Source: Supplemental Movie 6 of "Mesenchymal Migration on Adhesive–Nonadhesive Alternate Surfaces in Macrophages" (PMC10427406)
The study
The authors place freshly isolated mouse peritoneal macrophages on glass patterned with adhesive fibronectin (FN) regions alternating with protein-repelling PEG regions, film them, and test what podosomes (actin-rich adhesion structures) do in their movement.

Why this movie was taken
To test drugs that interfere with actin and podosome formation. Part I (top row) is cytochalasin D (CytoD, an actin polymerization inhibitor); Part II (bottom row) is CK666 (an Arp2/3 inhibitor). In each row the left panel is a close-up (scale bar 10 µm) and the right a wide field with several stripes (scale bar 20 µm). Grey is transmitted light (apparently DIC); red is most likely dye-labelled FN, so the non-red areas would be PEG. Cells carry no stated label. No untreated control is shown. Printed clocks start at 0 min and differ between panels: they end at 216 min (CytoD close-up), 360 min (CytoD wide field) and 215 min (both CK666 panels). When the drug was added relative to 0 min is not stated.

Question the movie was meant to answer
How do the macrophages behave on FN and PEG regions over time under each drug?

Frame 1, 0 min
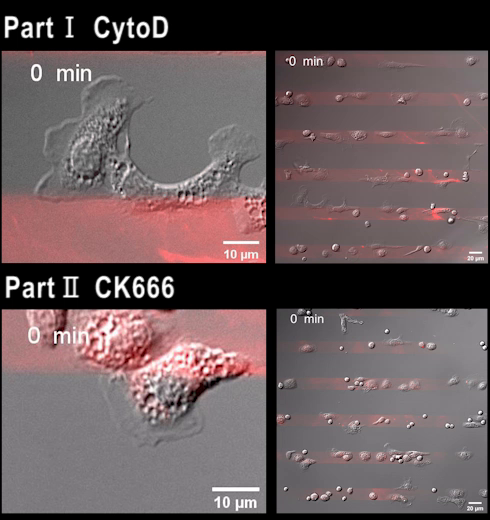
Peritoneal macrophages normally grip fibronectin (FN) through integrins and crawl by polymerizing actin. Arp2/3 builds the branched networks that push out lamellipodia and form podosome cores, while myosin pulls the cell body along. PEG resists protein adsorption and should offer integrins little to hold, so crossing onto it tests whether podosomes or other protrusions can provide traction there. CytoD caps filament barbed ends and blocks elongation generally; CK666 blocks Arp2/3 branch nucleation more selectively.

At clock zero, many macrophages in both wide fields lie on or beside FN stripes, some elongated along them and others still round and poorly spread, yet some already extend onto PEG. In the CytoD close-up, a macrophage has most of its granular body over PEG, with broad, thin lamellae fanning outward. A smooth concave edge sweeps between it and another lamella, as expected of a margin under tension between anchored points; whether this is one cell or two is unclear. The CK666 close-up shows a cell straddling the border, its thin lamella over PEG. Its granules carry FN-channel signal even beyond the stripe, possibly internalized FN. These spread shapes imply that actin architecture is still largely intact, although drug timing is unknown and podosomes are unlabelled.

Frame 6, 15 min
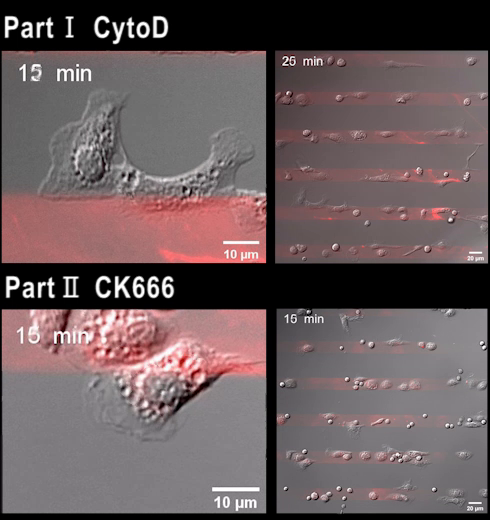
The CytoD macrophage is losing lamellar area over PEG while its contact along the FN border holds. Its scalloped outer lobes flatten into a straighter margin, the uppermost lamella draws back about 4 µm, and the far lobe shrinks slightly. The granular body narrows too, yet the concave edge stays taut between the remaining attachments. This fits blocked barbed-end growth: retrograde flow and myosin pulling probably continue without new filaments to replace what is withdrawn. In the wide field, another cell's fan over PEG has also withdrawn toward its stripe, while most cells have barely moved. The wide field contains these same close-up cells in the same poses, yet its clock already reads 25 min, so CytoD rates are uncertain by a factor of 5/3.

The CK666 macrophage instead remodels its lamella. The thin, folded sheet spreads sideways over PEG as the opposite flank retracts into a straight edge running back to a tapered FN attachment. Protrusion therefore persists, either from residual Arp2/3 activity or from formin-driven filaments. Without an untreated control, neither response can be firmly assigned to the drug.

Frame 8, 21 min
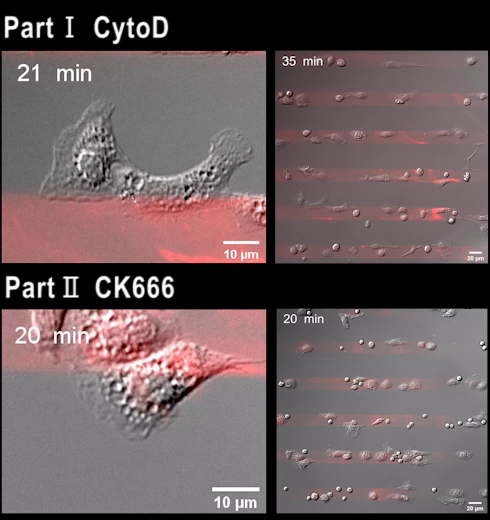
The CytoD macrophage keeps losing spread area over PEG, but slowly and unevenly, which suggests gradual weakening of protrusion rather than sudden detachment. Its uppermost lamella thins to a narrow tip and the granular cytoplasm beneath draws down toward the nucleus. The concave margin becomes shallower where it meets this arm, so the tension once held between anchored ends is probably relaxing as that end gives way. The far lobe and the FN-border contact hold, so attachment persists even where new actin growth is likely blocked.

The CK666 macrophage moves granule-rich cytoplasm about 2–3 µm sideways, parallel to the FN border and into the flank sheet it has just spread, rather than farther out over PEG. That sheet thins and ruffles, while the lamella beyond the granules narrows to a blunt tip without gaining reach. Its FN-side attachment tapers into thin strands behind the shift. This is how a cell begins to crawl along the border, with myosin contraction probably drawing in the rear, though one short step cannot yet show sustained travel. In both wide fields, most cells barely move.

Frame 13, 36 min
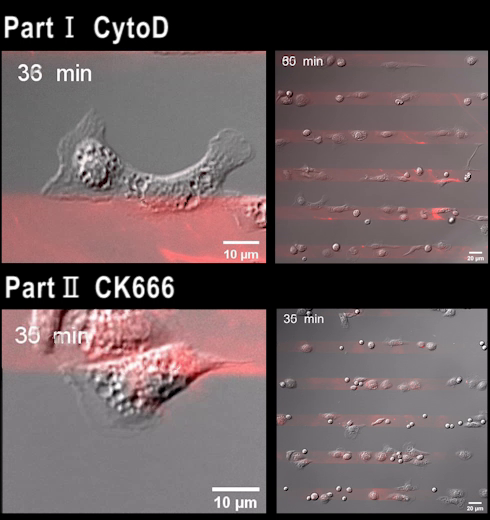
The CytoD macrophage is separating its cytoplasm from its lamella. Granules that filled the base of the upper arm gather into a compact, rounded mass around the nucleus, leaving a thin, nearly organelle-free sheet. That sheet draws down to a sharp tip, and its outer flank turns concave between this tip and the foot at the FN border. Myosin is probably still contracting a cortex that can no longer be rebuilt by barbed-end growth, while a few residual attachments hold. The far lobe and the connecting bridge barely change.

The CK666 macrophage, by contrast, broadens its lamella over PEG: between 25 and 30 min its blunt tip widens into a smooth, rounded sheet, which largely persists at 35 min. The sheet widens toward the side to which the granules are drifting but gains no outward reach, and the granules' PEG margin draws back 1–2 µm. Protrusion here therefore supports movement along the border better than advance into PEG, through either incomplete Arp2/3 inhibition or Arp2/3-independent actin assembly. Most wide-field cells stay put.

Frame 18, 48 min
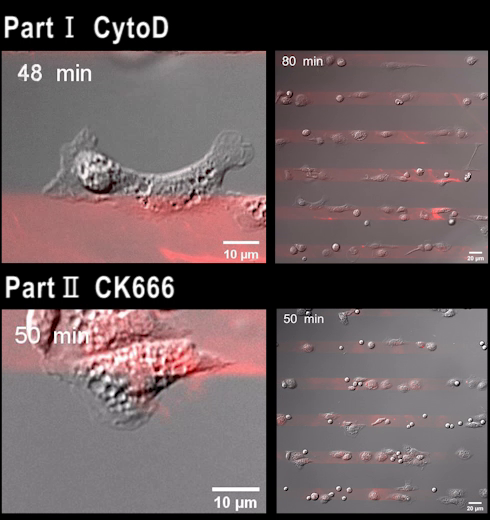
The CytoD macrophage keeps folding back from PEG toward its FN-border contact. Its upper arm shortens by about 5 µm to a blunt, ragged stump, and the perinuclear mass sinks toward the border, becoming rounder with a steeper edge. The foot, bridge and far lobe hold their reach. Loss is therefore local, probably because that arm's adhesions yield to cortical contraction that barbed-end growth no longer offsets.

The CK666 macrophage narrows its rounded lamella over PEG by 1–2 µm and shortens its FN-side tail by about 5 µm, while its granules advance another 2–3 µm along the border behind a thin sheet on the side opposite the tail. Front advance with rear shortening fits slow crawling along FN better than contraction from all sides, although contraction probably supplies the tail retraction. The FN-channel signal uncovered on PEG beside the receding flank has not changed shape or place since 0 min, so the cell is not seen depositing it; it may be a single early fluorescence image laid over later transmitted-light frames. Most wide-field cells still hold position.

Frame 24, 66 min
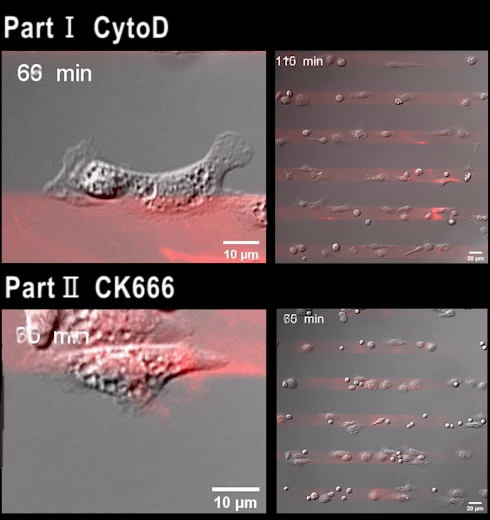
The CK666 macrophage now gives up most of its hold on PEG and shifts along FN. Its rounded lamella shrinks from about 55 min to a small ragged tip, granular cytoplasm withdraws by roughly 3–4 µm, and the body flattens into a band along the border. A thin sheet extends along the FN side, opposite the tapered tail, and the granules follow it by about 3 µm. Cortical contraction probably overcomes weak PEG contacts while integrins hold on FN, so the cell trades outward spread for movement along its stripe. The FN-channel patches stay put as granules move past; because this overlay does not change at all, it cannot tell FN on the substrate from FN that was inside the cell when the image was taken.

The CytoD macrophage retracts more slowly: its upper arm loses about 3 µm, and the perinuclear mass sinks and flattens toward the border and bridge. The far lobe still holds, so residual adhesion outlasts protrusion there. Most wide-field cells remain in place, which fits poor translocation but lacks an untreated comparison.

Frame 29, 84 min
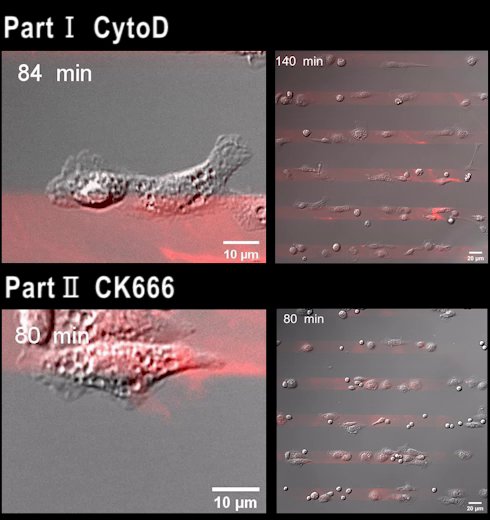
The CytoD macrophage is now narrowing the far lobe over PEG that had outlasted its upper arm, although its tip keeps almost the same reach. The lobe's rounded head thins from about 75 min into a tapered arm, granules reach into its base, and the upper arm loses roughly another 4 µm. The perinuclear mass flattens and settles 2–3 µm onto FN. The bridge pinches beside it, separating two granular masses; whether they belong to one cell or two neighbours remains open. Contraction thus strips some PEG attachments sooner than others, while FN contacts hold.

The CK666 macrophage continues along FN: granular cytoplasm advances about 3–5 µm along the border, away from the anchored tail, and fills the FN-side sheet laid down earlier. The body follows its protrusion here, as expected where integrins have ligand to grip. A thin lamella also spreads over PEG on the same flank as the older tip recedes slightly, so some Arp2/3-independent or incompletely inhibited protrusion persists. Most wide-field cells stay put.

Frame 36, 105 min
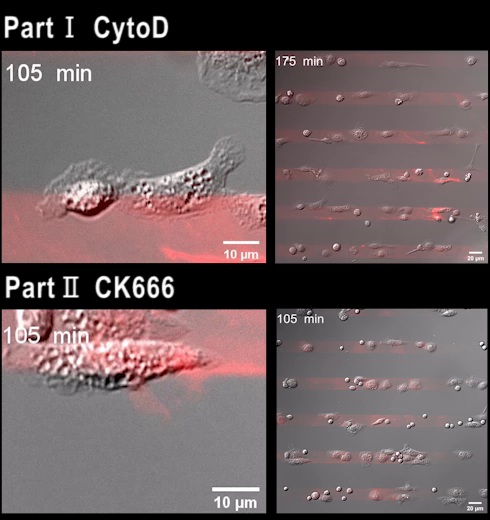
The CytoD-treated macrophages can still extend over PEG. From about 96 min another macrophage enters the close-up from the neighbouring FN stripe, where the wide field shows it already anchored, and by 105 min its broad, granule-rich front reaches 9–10 µm into view over PEG. Actin assembly is therefore probably only partly blocked, or pressure-driven spreading contributes. The original macrophage also rounds its ragged stump into a low, wider fan and pushes a small foot onto FN. Its perinuclear mass shifts away from the other granular mass, thinning the bridge between them, so two neighbouring cells now seems likelier. The far lobe narrows only slightly.

The CK666 macrophage withdraws from PEG but keeps travelling along FN. Its PEG tip is mostly gone by 95 min, having withdrawn about 4 µm, and its recent thin lamella shrinks too. The cell becomes a compact spindle along the border, with granules filling its tail; since 0 min the front of its granular mass has advanced about 12 µm along the stripe, while debris and round neighbours stay fixed. Contraction probably wins where integrin anchorage is weak. Most wide-field cells hold position.

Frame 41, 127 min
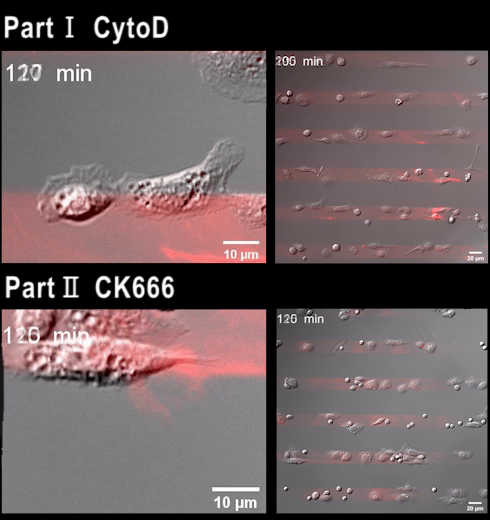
The CK666 macrophage moves its body slowly along the FN border, away from its tail. Granular cytoplasm drains from the tail over roughly 7 µm, leaving thin strands that stay attached to FN, while the opposite end of the granular mass shifts only about 2 µm. Tail contraction therefore outpaces frontal advance, probably because myosin empties a rear that integrins still anchor. The PEG-side margin recedes slightly, with no new lamella. The bright FN patch under the former tail is part of the same unchanging overlay, so its staying behind says nothing about what the cell carries.

The CytoD macrophage mostly holds its PEG fan, draws in its small FN foot and rounds up; its granules clear around a smooth oval, probably the nucleus. The far arm persists and widens slightly. The newcomer's front stalls at about 9 µm over PEG as its granules draw back, leaving a thin lamella, so its advance did not become sustained crawling. Most wide-field cells stay in place.

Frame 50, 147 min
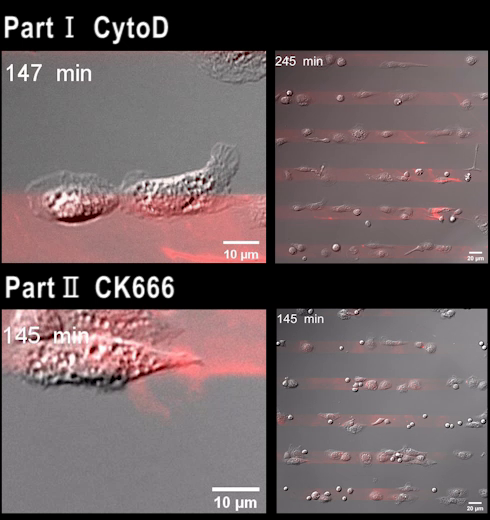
The CytoD-treated macrophages are reshaping their margins rather than travelling. The macrophage at the FN border turns its ragged PEG fan into a smoother rim: the outer edge draws in by about 2 µm while a flank beside the border spreads 2–3 µm away from its neighbour. Residual actin assembly probably still redistributes lamella locally. Where the bridge was, the neighbour rounds out its own small lamella over PEG, leaving two facing margins and strengthening the two-cell reading. That neighbour's far arm shortens slightly but holds, with a short spike just appearing at its shoulder, whereas the newcomer withdraws about 5 µm, so its earlier stall becomes retraction.

The CK666 macrophage pauses its travel and refills its rear. Granular cytoplasm returns about 5 µm into the tail, and the thin strands give way to a pointed tip on FN, while the front of the granular mass stays where it was. Rear emptying is thus reversible: fluctuating contraction probably shuttles cytoplasm toward an end still anchored to FN. Its PEG margin forms no clear new lamella. Most wide-field cells remain in place.

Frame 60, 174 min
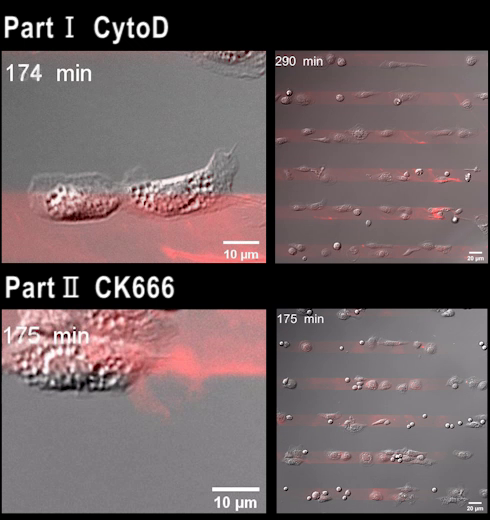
Tail anchorage is now giving way in the CK666 macrophage, even on FN, and lets the rear catch up with the body. From about 155 min its pointed tail thins to a strand, and by 175 min the strand is barely visible and the granular end lies roughly 8 µm back, while the front of the granular mass gains another 2 µm. Granules crowd around a smooth oval, probably the nucleus, which now sits about 20 µm along the border from its place at 0 min. A small granular bulge toward PEG near 155 min recedes by 165 min, so it gains no lasting ground. Cortical contraction probably outlasts adhesion renewal, which qualifies my earlier contrast between secure FN contacts and weak PEG ones.

The CytoD neighbour's far arm begins to slide back: its rounded lobe lowers by 1–2 µm while the tip of a thin spike stays fixed, probably a retraction fibre held by a residual attachment. Its granules become rounder and more vacuole-like, perhaps from vesicle swelling. The macrophage beside it keeps its PEG rim, while the newcomer withdraws further. In the wide field, a long, thin process that had bridged the whole PEG gap lets go of its far end between about 275 and 285 min and recoils onto one stripe within two frames, as a structure under tension would; most cells under both drugs stay put.

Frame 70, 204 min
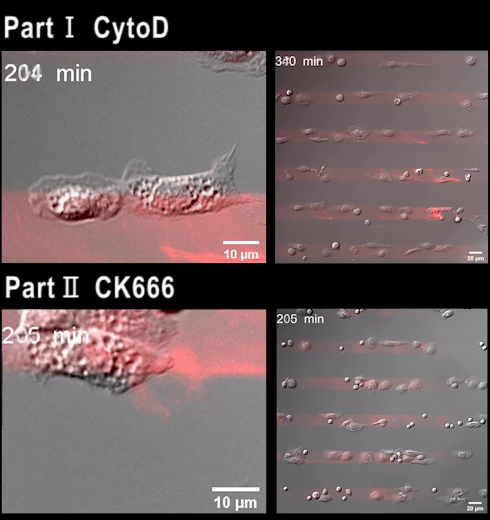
The CK666 macrophage now re-extends along FN toward the site its tail had just abandoned. A pointed tip appears by 180 min and lengthens by about 4 µm to about 205 min, with granular cytoplasm following by only 1–2 µm. The opposite end draws in by about 3 µm and the PEG-side flank recedes. The body therefore shortens and gives back a little of its travel, probably through unbranched actin growth or residual Arp2/3 activity coupled to contraction at what had been the front. My earlier reading of failing FN anchorage should be softened: that attachment was lost but the cell could re-establish contact there.

The CytoD macrophages only remodel in place. The neighbour's far arm over PEG now collapses from a rounded lobe to a narrow, ragged stump, while its spike tip stays put and so grows longer relative to it, as a retraction fibre would. The same cell raises a rounded lamella 2–3 µm over PEG beside its neighbour, and its granular mass settles slightly. The neighbour gains a thin FN-side rim as its PEG rim dips a little. Local protrusion thus survives without travel, and most wide-field cells stay put.

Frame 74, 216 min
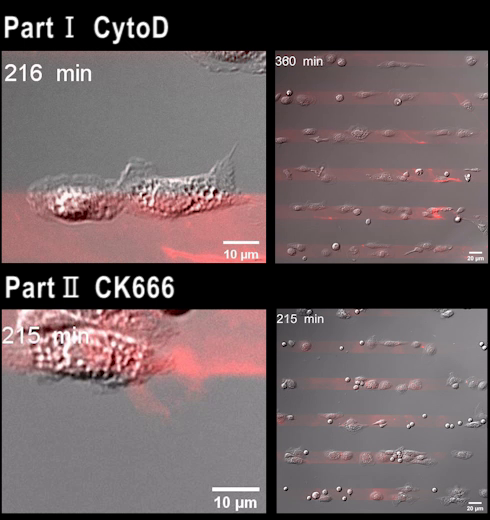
The CK666 macrophage keeps shortening along FN around the end it had just re-extended. The pointed tip broadens into a thin, frayed fringe by 210 min without losing reach, the granules behind it pack into a blunt, rounded end that holds its place, and the opposite end of the granular mass draws in another 1–2 µm by 215 min. The PEG-side corner recedes too, leaving a low, ragged margin. Contraction probably compacts the body against a contact that persists on FN. Despite these late reversals, the granular body remains well over 10 µm along the stripe from its place at 0 min.

The CytoD macrophages also remodel in place. Beside the cell-cell junction, one broadens its lamella over PEG while its spike persists; the other's granular mass flattens slightly. The newcomer keeps only a 1–2 µm sliver in view over PEG, so its withdrawal is almost complete.

Most wide-field cells stay on or beside their stripes. Under both drugs, then, protrusion survives without sustained PEG crossing, and the CK666 cell can still creep along FN, though assigning this to podosome loss would need actin labelling and untreated controls.

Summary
Macrophages hold FN through integrins, extend by actin assembly and retract by myosin contraction. PEG should offer little grip, so body position probably reflects the balance between protrusion, adhesion and contraction. At 0 min, the close-up macrophages under both drugs already had lamellae and granular cytoplasm over PEG. Under CytoD, the upper arm shrank between 15 and 84 min as the perinuclear mass settled toward FN. The granular masses then resolved into what look like two neighbours, and the second cell's far arm began sliding back around 174 min and became a stump with a spike by about 204 min. Small lamellae still formed, and from about 96 min a macrophage from the next stripe reached 9–10 µm into view over PEG before withdrawing almost completely. Under CK666, the lamella broadened at 30–35 min without gaining reach, then mostly retracted from 55 to 95 min. Meanwhile the cell crept along the FN border, its nucleus moving about 20 µm by 175 min (roughly 0.1 µm/min), before a small reversal. Most wide-field cells stayed on or beside stripes. Contraction against weak PEG adhesion probably explains the retreat.

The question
Partly. Under both drugs, macrophages keep changing shape, but the close-up cells withdraw most of their bodies from PEG to the FN border and do not cross. Movement along FN is not abolished under CK666, which fits Arp3-depleted fibroblasts keeping near-normal random migration rates [PMC7882613]. For CytoD, compare 0, 36, 84 and 216 min; for CK666, 0, 35, 80 and 175 min. The close-ups show cells also present in the wide fields, so they are not independent examples. The two CytoD clocks disagree for the same frames (216 against 360 min at the end), so CytoD rates are uncertain and should not be compared closely with CK666. As an external reference, a macrophage with no stated drug in the paper's Movie 1 spans a comparable PEG gap with its front by about 55 min and brings its body over by about 80–90 min. That is one cell, from another experiment. Without a matched control, drug timing or podosome labelling, this movie cannot show that the drugs cause the confinement, or that podosome loss does.

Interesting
1. The FN-channel patches beyond the CK666 stripe are present and unchanged from 0 min, with no bleaching, and lie wholly within the cell outline until about 25 min. The overlay is probably one image taken near the start, so the patches could be FN inside or under the cell then, not material laid down during filming. In the CytoD close-up the FN channel does fade by about 20%, so it was refreshed, and faint spots appear in granule-rich cytoplasm over PEG, strongest near 105–130 min. These may be FN uptake; low confidence. Image the FN before seeding and in every frame.

2. Under CK666, the cell creeps along FN by uneven steps: cytoplasm leaves the tail (about 120 min), returns (147), withdraws as the tail lets go (174), and the tip re-extends (204). Loss of PEG hold with retained FN crawling would suggest that PEG traction needs branched actin more. The steps are clear in this one cell; the cause is uncertain. Track many control and treated cells with myosin and actin reporters, adding myosin or formin inhibitors.

3. The CytoD neighbour's far arm over PEG outlasts the first cell's upper arm by over an hour, then slides back along a spike whose tip stays fixed. In the wide field, a process bridging the whole PEG gap persists for more than 4 h on its clock, then recoils within about 10 min. Some contacts may be unusually durable and under tension. Moderate confidence in the order, low in the mechanism. Image vinculin, integrin and local FN, then cut the arm by laser to test tension.

